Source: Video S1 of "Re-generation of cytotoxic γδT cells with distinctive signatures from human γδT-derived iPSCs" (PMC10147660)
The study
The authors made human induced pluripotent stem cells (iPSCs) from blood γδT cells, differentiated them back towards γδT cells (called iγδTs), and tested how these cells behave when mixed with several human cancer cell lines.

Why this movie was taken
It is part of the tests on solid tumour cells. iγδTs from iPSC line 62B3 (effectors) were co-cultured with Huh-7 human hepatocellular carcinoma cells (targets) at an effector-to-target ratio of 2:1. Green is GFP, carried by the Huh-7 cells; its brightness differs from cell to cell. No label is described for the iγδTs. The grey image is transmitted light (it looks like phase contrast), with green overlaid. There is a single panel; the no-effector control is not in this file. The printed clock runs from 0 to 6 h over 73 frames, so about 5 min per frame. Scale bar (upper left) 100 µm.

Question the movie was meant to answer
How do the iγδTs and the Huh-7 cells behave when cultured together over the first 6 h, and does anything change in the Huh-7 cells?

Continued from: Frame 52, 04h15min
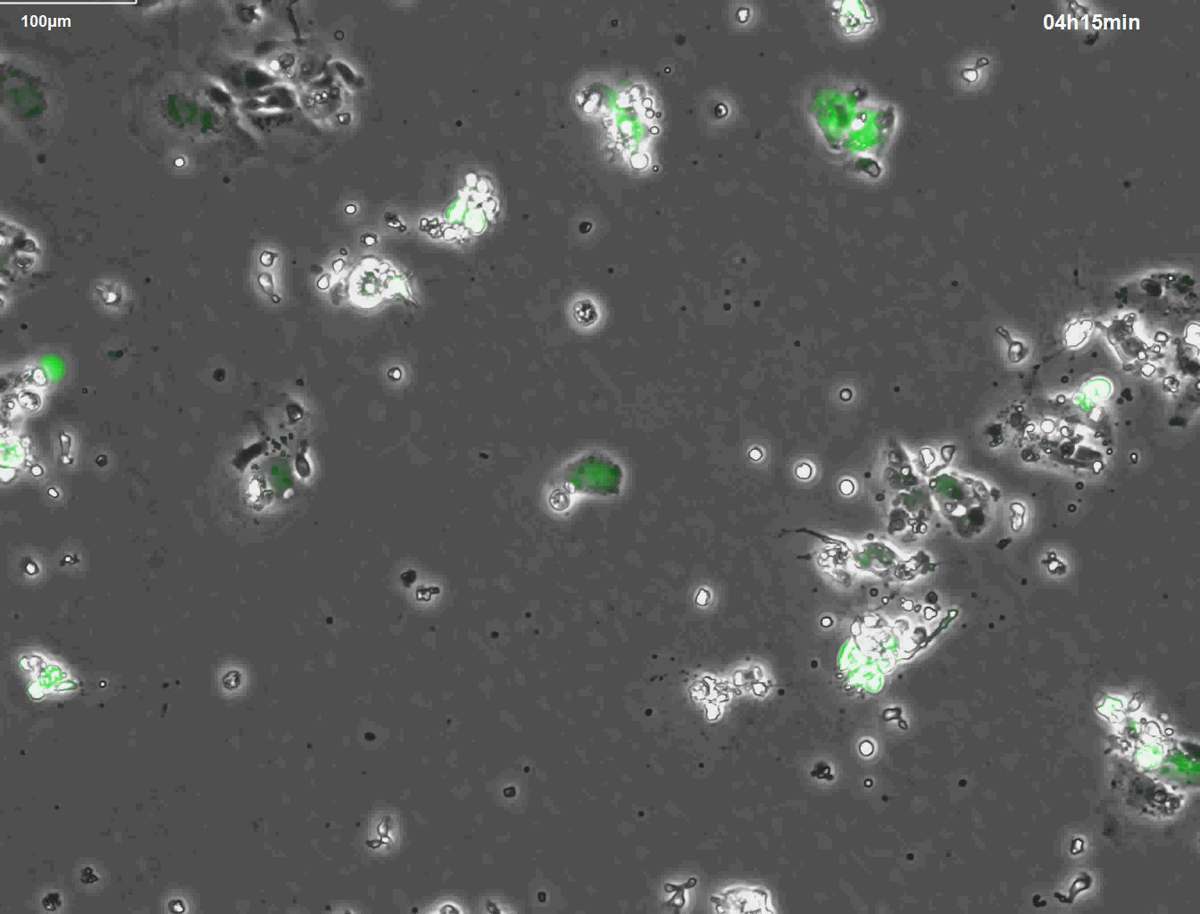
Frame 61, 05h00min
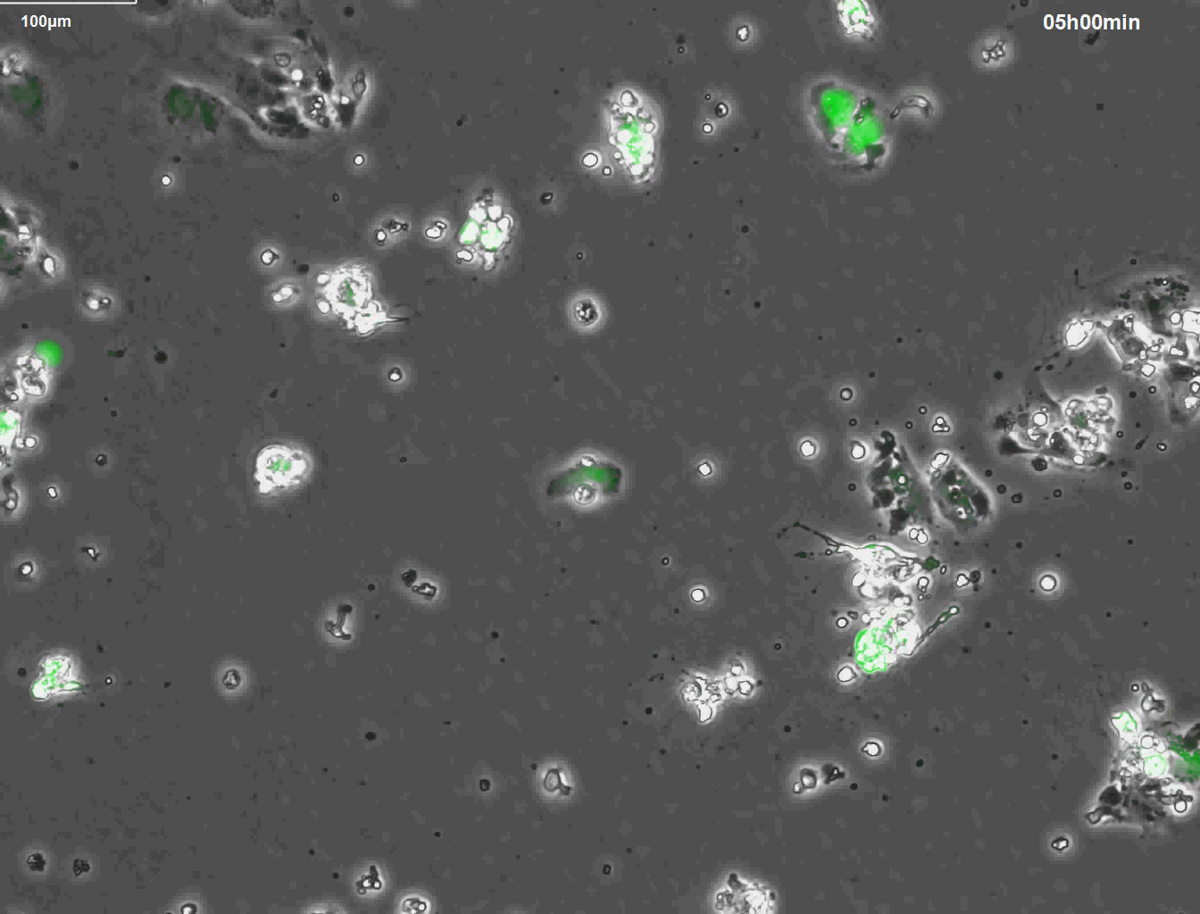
Killing resumes, and another injured tumour cell ruptures, most likely. In the right-hand group, the GFP-filled sphere stays bright to 04h40min. By 04h45min nearly 90% of its signal has gone, and it loses its phase brightness at the same moment, leaving a grey, lobed remnant in place with only faint GFP by 05h00min. Losing both soluble protein and optical density fits membrane failure, as secondary necrosis more than 3 h after this cell contracted, and a ghost left behind argues against detachment. The left-edge sphere keeps its GFP.

Fresh collapse continues. The dim GFP-positive Huh-7 cell below the left-central mass, crowded by iγδTs, narrows and then becomes a compact, phase-bright ball between 04h40min and 04h45min, without re-spreading. That again fits adhesion failing suddenly under contraction, probably after lethal hits. Just above the island, another dim cell draws its body in by 05h00min while long processes remain anchored.

The two dim cells above it separate and lengthen, so they persist. The isolated central cell bends into a crescent around a round, vesicle-filled cell that has sat against it for hours; that companion never polarises, so this survivor has had fewer active iγδT contacts than the cells that died. It stays spread and GFP-positive, as do the daughters and upper-right cell.

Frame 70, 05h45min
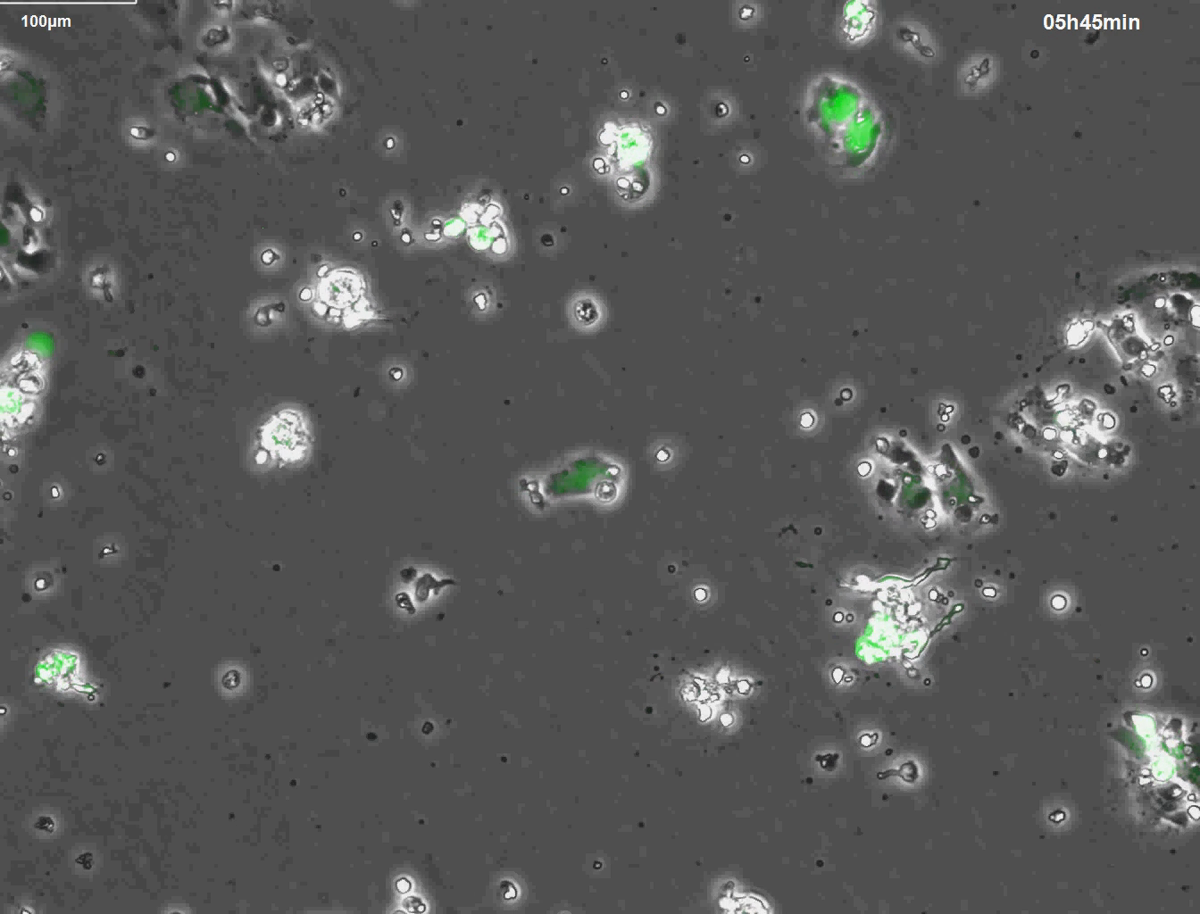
An injured tumour cell is now pulling itself off its anchors. The dim Huh-7 cell just above the island, whose body had already drawn in, keeps its long left process until about 05h30min. By 05h35min that process has broken, leaving small, faintly GFP-positive tips on the dish, and the stump recoils into a bright rounded end by 05h45min while the right process holds. Actomyosin tension probably exceeded the strength of the thinned process, so torn remnants stayed behind. The recently collapsed ball below the left-central mass turns from rounded to knobbly by about 05h15min, which fits blebbing after contraction and favours terminal injury.

Resistance continues elsewhere. The isolated central cell straightens with its round companion still attached, supporting reversible deformation. The two dim cells above the island lean together but stay spread, as does the upper-left daughter region. The upper-right cell keeps its two GFP-positive lobes although fewer iγδTs overlie it, which weakens my indentation reading; two apposed cells or a binucleate cell are possible.

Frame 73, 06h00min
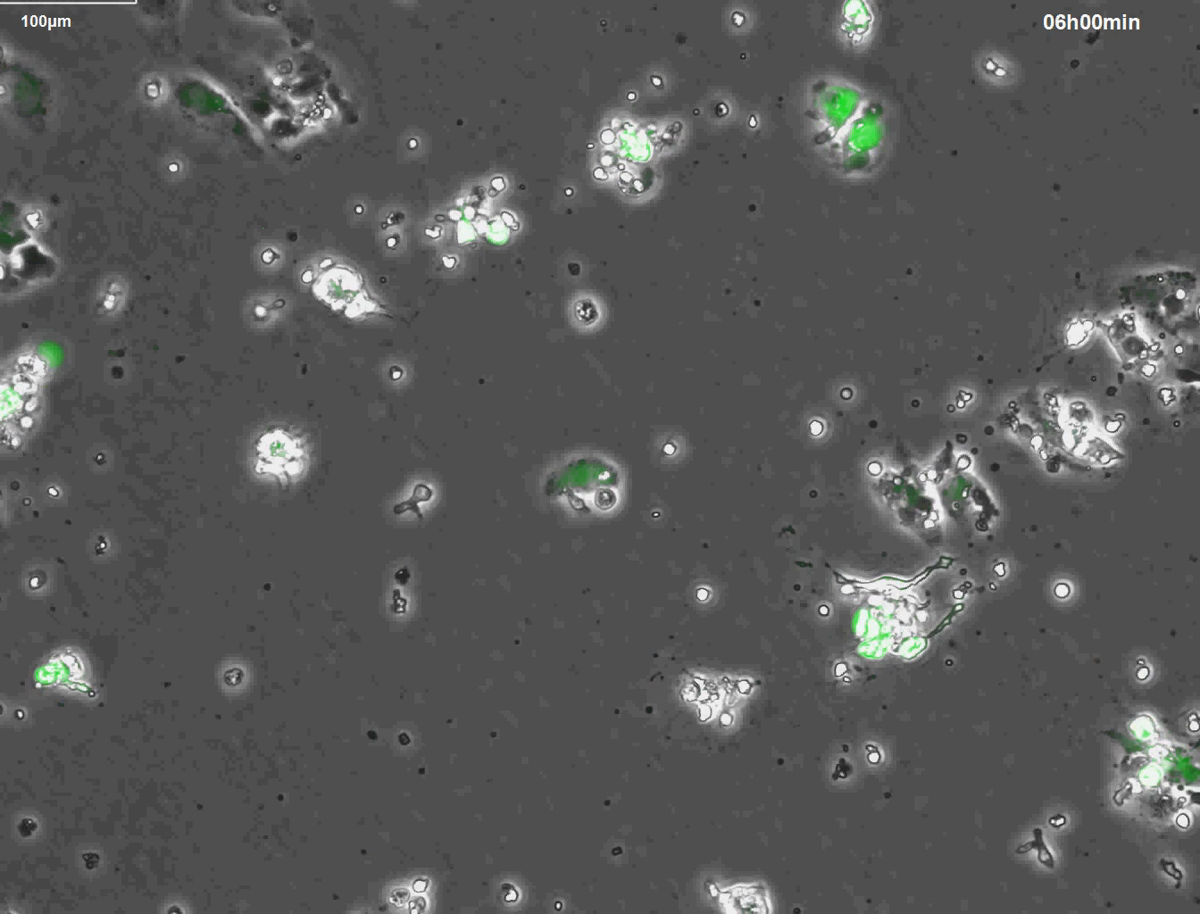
The co-culture ends with killing unfinished: iγδTs still probe survivors, and most collapsed Huh-7 cells have not recovered. An iγδT at one tip of the isolated central cell crawls along to its lower flank by 06h00min, and the cell bends into a crescent but stays spread and GFP-positive, supporting deformation by attached cells rather than lethal contraction.

Next to the two dim cells, in the right-hand group, a crowded flat Huh-7 cell becomes an angular, phase-bright body by 06h00min, perhaps early contraction. The drawn-in cell above the island still spans two arms across a concave edge; its left stump reaches out again, so it was either incompletely severed or has re-attached. The cleft across the upper-right cell is clearer, favouring two apposed cells.

The left-edge sphere is still GFP-filled at the same size, although its signal is about a third below its brightest, at about 03h20min, while the surviving upper-right cell has barely faded. Its membrane has not ruptured, but slow leakage is possible. Overall, asynchronous contraction and blebbing under iγδT contact fit cytotoxic killing, mostly without rapid leakage, but without the no-effector control this movie alone cannot prove cause.

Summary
IγδTs act as mobile effectors that settle, crawl, and arrest on Huh-7 cells, which depend on adhesion to stay spread. At the start the Huh-7 cells are flat. By 25 min most iγδTs have landed, polarised and begun gathering on them; separate, free iγδTs then fall to well under half their early number by 3 h. From about 40 min, contacted Huh-7 cells lose their spread shape one by one, often within 5-10 min, becoming phase-bright and then knobbly or lobed. Known γδT killing, through perforin and granzymes or death receptors, would explain this by caspase-driven actomyosin contraction, adhesion loss and blebbing, but no label reports these steps.

Collapse reaches many cells by 02h35min, including some that had held out or re-flattened. It then slows, with fresh collapses near 03h50min and 04h45min. Most collapsed bodies keep GFP, so early gross rupture is uncommon, but two cells lose most of theirs: the smaller topmost cell, fading from about 01h10min, and a sphere in the right-hand group between 04h40min and 04h45min. One Huh-7 cell divides around 01h30min and another probably did around 01h00min; several cells remain spread at 06h00min.

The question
The movie answers partly. It clearly shows iγδTs migrating to, crowding and staying around Huh-7 cells, and many Huh-7 cells changing from flat (00h00min) to contracted, blebbed bodies. The island and right-hand group show this by 01h00-01h05min, the lower-left cell by 01h20min, the upper-central cells by 01h50min, and the lower-right pair by 02h35min. Most collapsed masses have not re-spread at 06h00min, which favours cytotoxic injury. The isolated central cell and the upper-right cell survive, so killing is incomplete at 6 h. The movie does not establish cause, because the no-effector control is absent, or the death pathway, because neither caspase activity nor membrane permeability is reported.

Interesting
1. Membrane failure lags far behind collapse, and by very different times. One contracted cell loses its GFP within minutes of shrinking, another more than 3 h after contracting, and a large bleb at the left edge, on a remnant that had travelled there, stays GFP-filled from 02h20min to 06h00min. Apoptosis with delayed secondary necrosis is likely for most (moderately sure), so GFP loss or dye release may underestimate early killing. Caspase-3/7 and membrane-impermeant DNA dyes, with caspase or perforin inhibition, would test this.

2. Some Huh-7 cells re-flatten before final collapse, and others survive contact. In CD8 T cells attacking solid-tumour cells, reversible sublethal hits add up to death only if several arrive within tens of minutes (PMC8410835); the same may hold here (a guess). The isolated central cell fits, since its lasting companion is a round, non-crawling cell, but the crowded dim cells and the daughters also survive, so low ligand levels or better repair are possible. Labelled iγδTs and a calcium reporter in Huh-7 cells would count hits; staining survivors for NKG2D ligands and butyrophilins would test ligand levels.

3. An iγδT stretched to about 130 µm by 02h45min before its rear let go by 02h50min. Slow rear release may limit serial killing (a guess; the stretching is sure). In cytotoxic T cells, stronger LFA-1 enrichment at the synapse went with poor detachment and less serial killing (PMC4979520). Labelled iγδTs with partial LFA-1 blockade or altered myosin activity, scored for detachment and kills per cell, would test it.

